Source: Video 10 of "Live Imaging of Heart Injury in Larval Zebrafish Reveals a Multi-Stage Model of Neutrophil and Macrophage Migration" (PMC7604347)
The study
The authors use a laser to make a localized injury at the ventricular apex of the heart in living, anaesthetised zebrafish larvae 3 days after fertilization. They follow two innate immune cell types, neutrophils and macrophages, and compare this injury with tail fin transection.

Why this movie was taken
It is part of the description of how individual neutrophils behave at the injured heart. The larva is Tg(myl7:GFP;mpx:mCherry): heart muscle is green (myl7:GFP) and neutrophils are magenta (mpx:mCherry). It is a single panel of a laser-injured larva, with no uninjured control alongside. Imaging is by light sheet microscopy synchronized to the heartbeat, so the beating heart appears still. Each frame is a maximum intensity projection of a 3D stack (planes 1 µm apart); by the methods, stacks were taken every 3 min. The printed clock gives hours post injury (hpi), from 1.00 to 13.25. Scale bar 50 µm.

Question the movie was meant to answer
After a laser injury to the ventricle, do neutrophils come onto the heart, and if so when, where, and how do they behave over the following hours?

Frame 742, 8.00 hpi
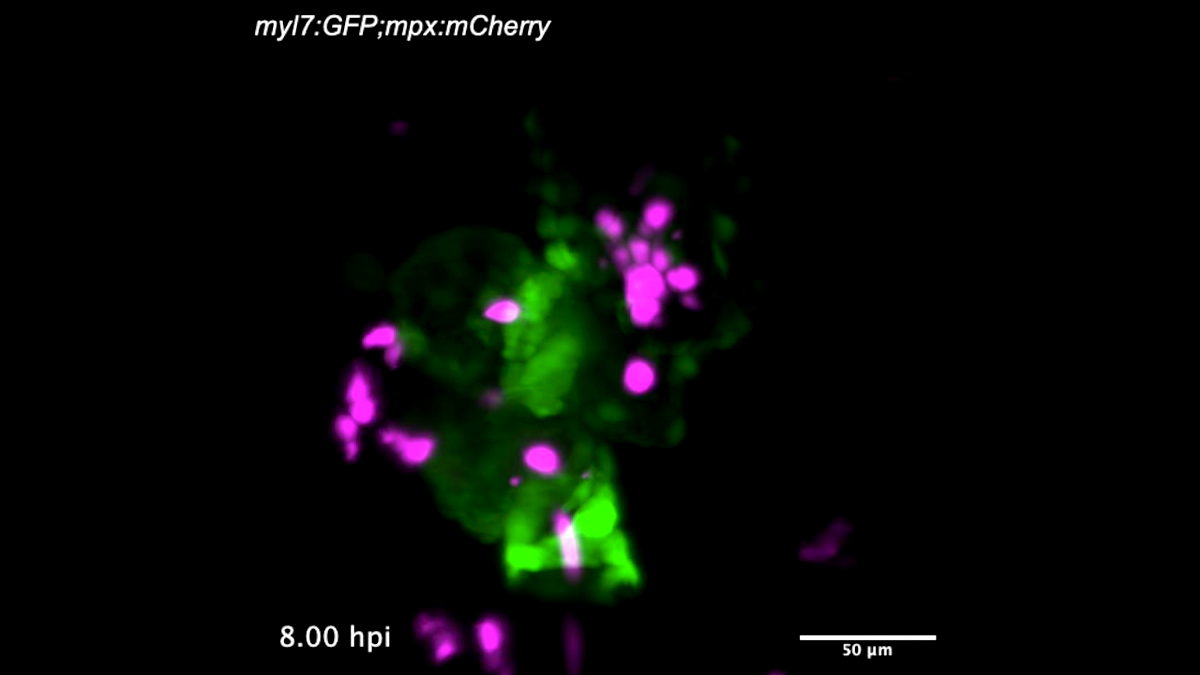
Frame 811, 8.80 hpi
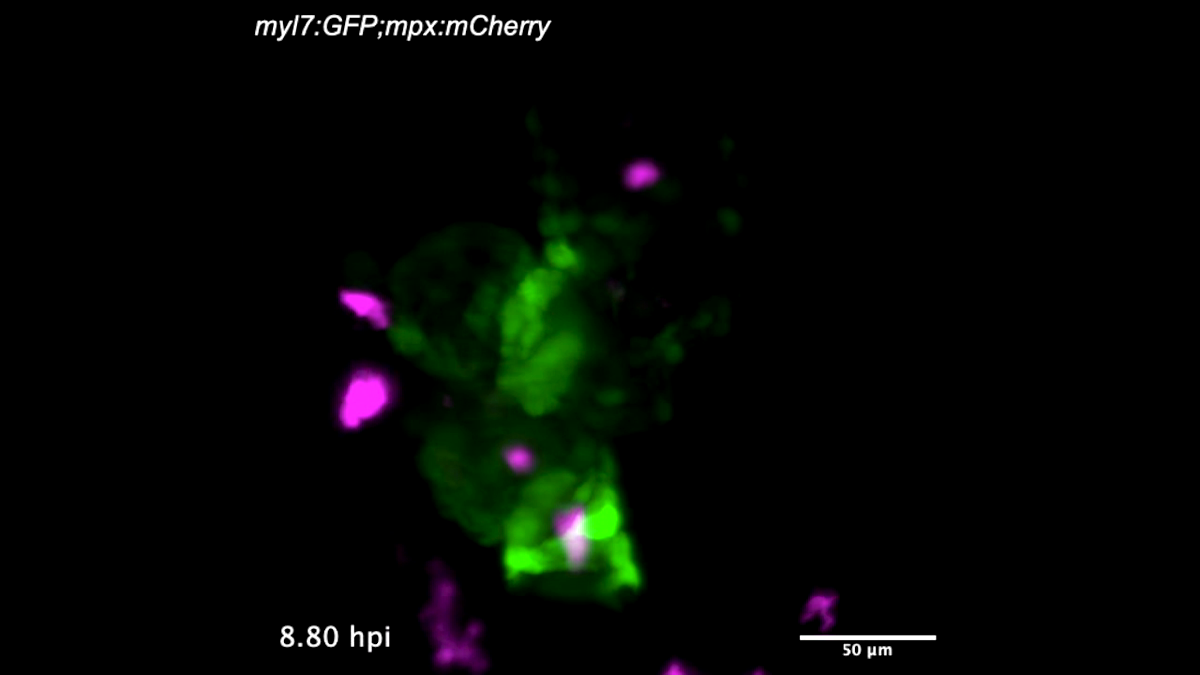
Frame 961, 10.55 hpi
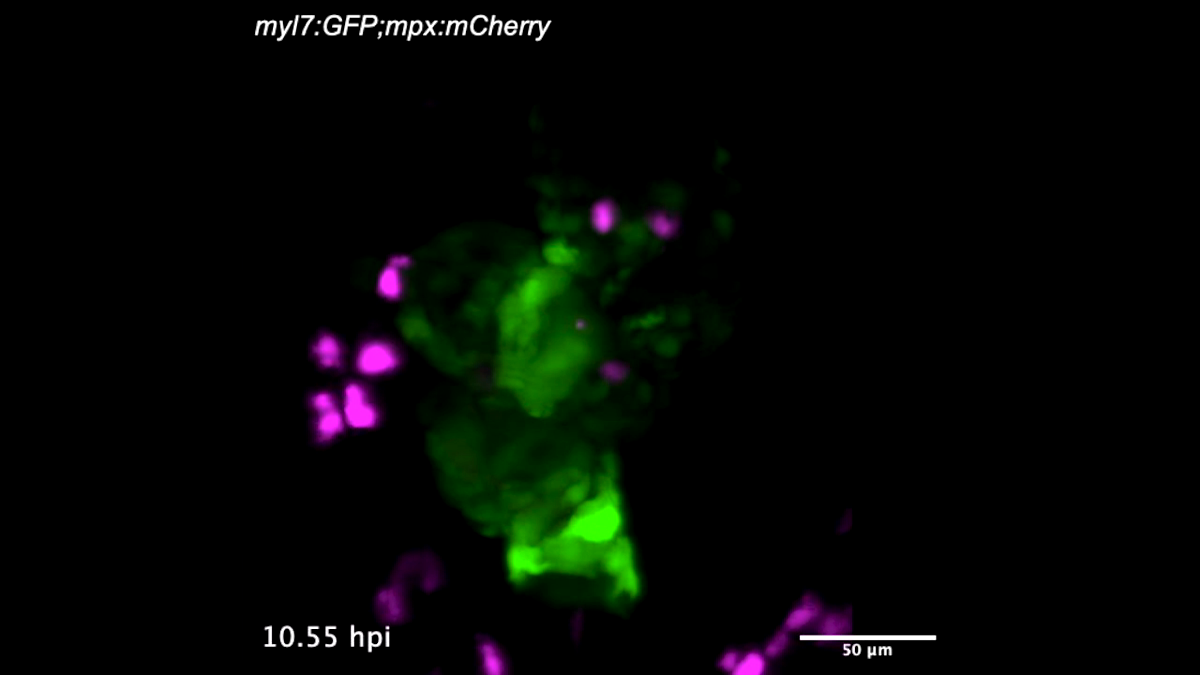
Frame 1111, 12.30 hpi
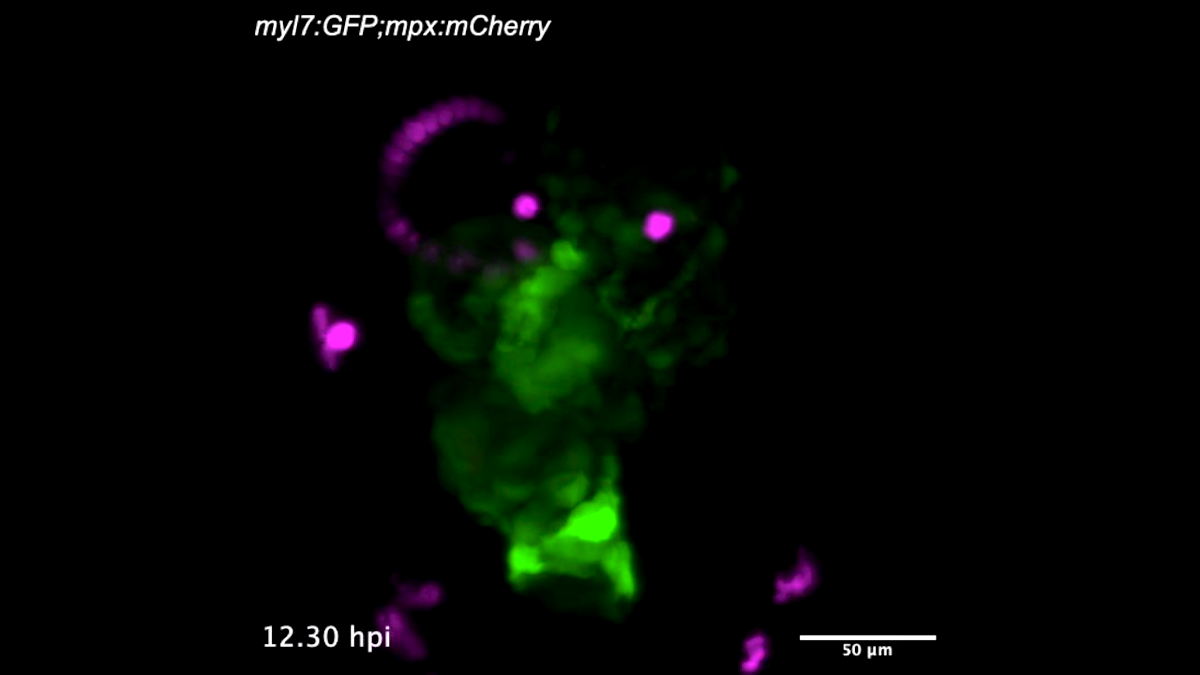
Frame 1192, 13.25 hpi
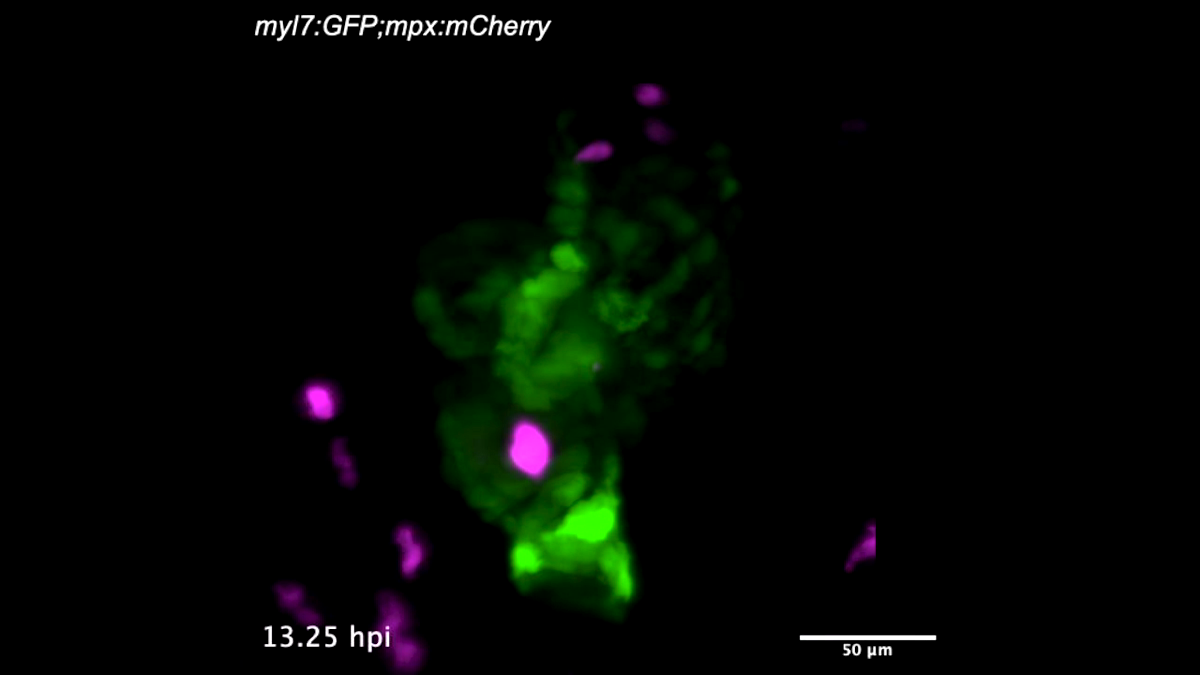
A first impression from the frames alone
Neutrophils apparently carried round a loop next to the heart, not crawling. Seen: from 12.05 to about 12.45 hpi a curved row of round mpx:mCherry spots recurs in the same region. Its width changes, and its brightness is graded along the arc: at 12.45 hpi it is brightest near the heart and fades outward. Known: planes are 1 µm apart and each is gated to the heartbeat, so one drifting cell can be recorded many times per stack. Inference: a detached, rounded neutrophil circulates in pericardial fluid stirred by the beat, giving a non-crawling route around the heart. The arc at 12.30 hpi seems to hold more overlapping spots than the planes a roughly 10 µm cell should occupy. That implies several cells, movement in depth along with the scan, or axial blur. The loop appears soon after the last neutrophils leave the ventricular margin (11.75-11.85 hpi), so a washed-off cell is possible but untraced.

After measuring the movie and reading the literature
Neutrophil swept round a loop by the heartbeat
In one injured zebrafish larva, a round white blood cell beside the heart appears as a ring of beads for about 25 minutes, most likely because the beating heart pushed it round while the microscope took one slice per beat; the same paper already describes such cells being propelled round the heart.

What could not be tested comes first. There are no raw z-stacks, no fluid tracer, no vessel marker in this larva and no uninjured light-sheet movie. The number of cells, their direction, the carrying force and any link to injury are therefore inferred or open.

The ring of beads is real, but it is one loop in one larva. It appears in nine consecutive stacks, 12.05 to 12.45 hpi, strong in eight and faint at 12.40, beside the atrioventricular junction and outside the green muscle. Strong stacks hold 4,300-8,800 magenta pixels there; no other stack exceeds about 1,615. Beads differ between stacks and other cells are not multiplied, so repeated frames and shake are unlikely.

The best explanation is a rounded neutrophil carried round by the beat. The microscope takes one synchronised image, then moves to the next depth, so a moving cell leaves one copy per plane. The path in one stack, if one cell made it, is far too long for crawling at about 4 um/min.

Several results cut against the simplest version. Beads are further apart near the heart in five of seven stacks, but not in the other two. At least three stacks have two brightness peaks and one bright position recurs, so a tilted orbit, several laps or a second cell remain possible. The neutrophil at the ventricular margin seems to return to the outer cluster before the loop starts, so it is not clearly the source; the cluster then loses about one cell's area.

Related behaviour appears in two of four other movies. In real-time Video 3 one neutrophil moved forward in 11 of 12 beat-to-beat steps, while three stationary controls made no net progress. In Video 12 rows of neutrophil spots cross kdrl-negative space below the heart. Sampled frames of Video 11 (macrophages) and Video 2 (2 hpi) show none.

The finding is already in the source paper, which says neutrophils were 'being propelled forwards with each cardiac contraction' round the injured heart. Figures 2-6 and 8 do not show it. Proepicardial cells moving in the same cavity are also known. What remains is small: a local loop in Video 10 that the passages read do not mention, and a caution that such bead rows should not be counted as many neutrophils.

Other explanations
1. Several floating cells in one orbit (about 25%; still passive carriage). For: two brightness peaks, recurring bright spot. Against: starts and stops as a unit.
2. Cells flowing in a vessel or the atrial lumen (about 12%). For: no endothelial marker in this larva; circulating neutrophils rise after heart injury (Fig. 4F); a spot row also crosses the atrial region at frame 279. Against: loop lies outside the GFP outlines and its radius changes between stacks; Video 12 rows run through kdrl-negative space, but that is another larva.
3. Ring of stationary cells (about 2%). Against: positions, spacing and size change every 3 min and all vanish together.
4. Stage shake, ghosting or reflection (under 3%). Against: other neutrophils and muscle in the same stacks are not multiplied. The bead look itself is a sampling effect.
5. Fast crawling (under 3%). Against: path length per stack and round shape.

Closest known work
Nearest: PMC7604347 (source, opened in passages). Same: neutrophils propelled round the injured heart at each contraction. Differs: near-full circuit at 24 hpi, not a small side loop at 12 hpi. Left as new: only the local closed orbit in Video 10 and its bead appearance under gating.
PMC4048602 (Plavicki 2014, opened in passages): proepicardial cells and aggregates often seen moving in the pericardial space of zebrafish larvae; other cell type. It cites Peralta 2013 (heartbeat-driven pericardiac fluid forces), not found in the search and not opened.
PMC6858381 (Taylor 2019, opened in passages): same gating and injury; no loop in passages read.
PMC8601713, PMC9616726 (opened in passages): same injury and imaging; no floating or propelled neutrophils in passages found.

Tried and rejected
Single smooth depth profile as proof of one cell: failed in at least 3 stacks. 'Faster near the heart' as a general rule: narrowed, 5 of 7 stacks. Washed-off margin cell as source: weakened. Automatic spot counts: approximate because bright parts saturate; the 12.20 profile picks up title text. First Video 3 tracker jumped between blobs late in the film, so it was repeated over 13 beats with three controls; one control near the heart shifted 6 px/beat at most and had no net progress. Lap time in seconds not given, as the playback rate is unverified.

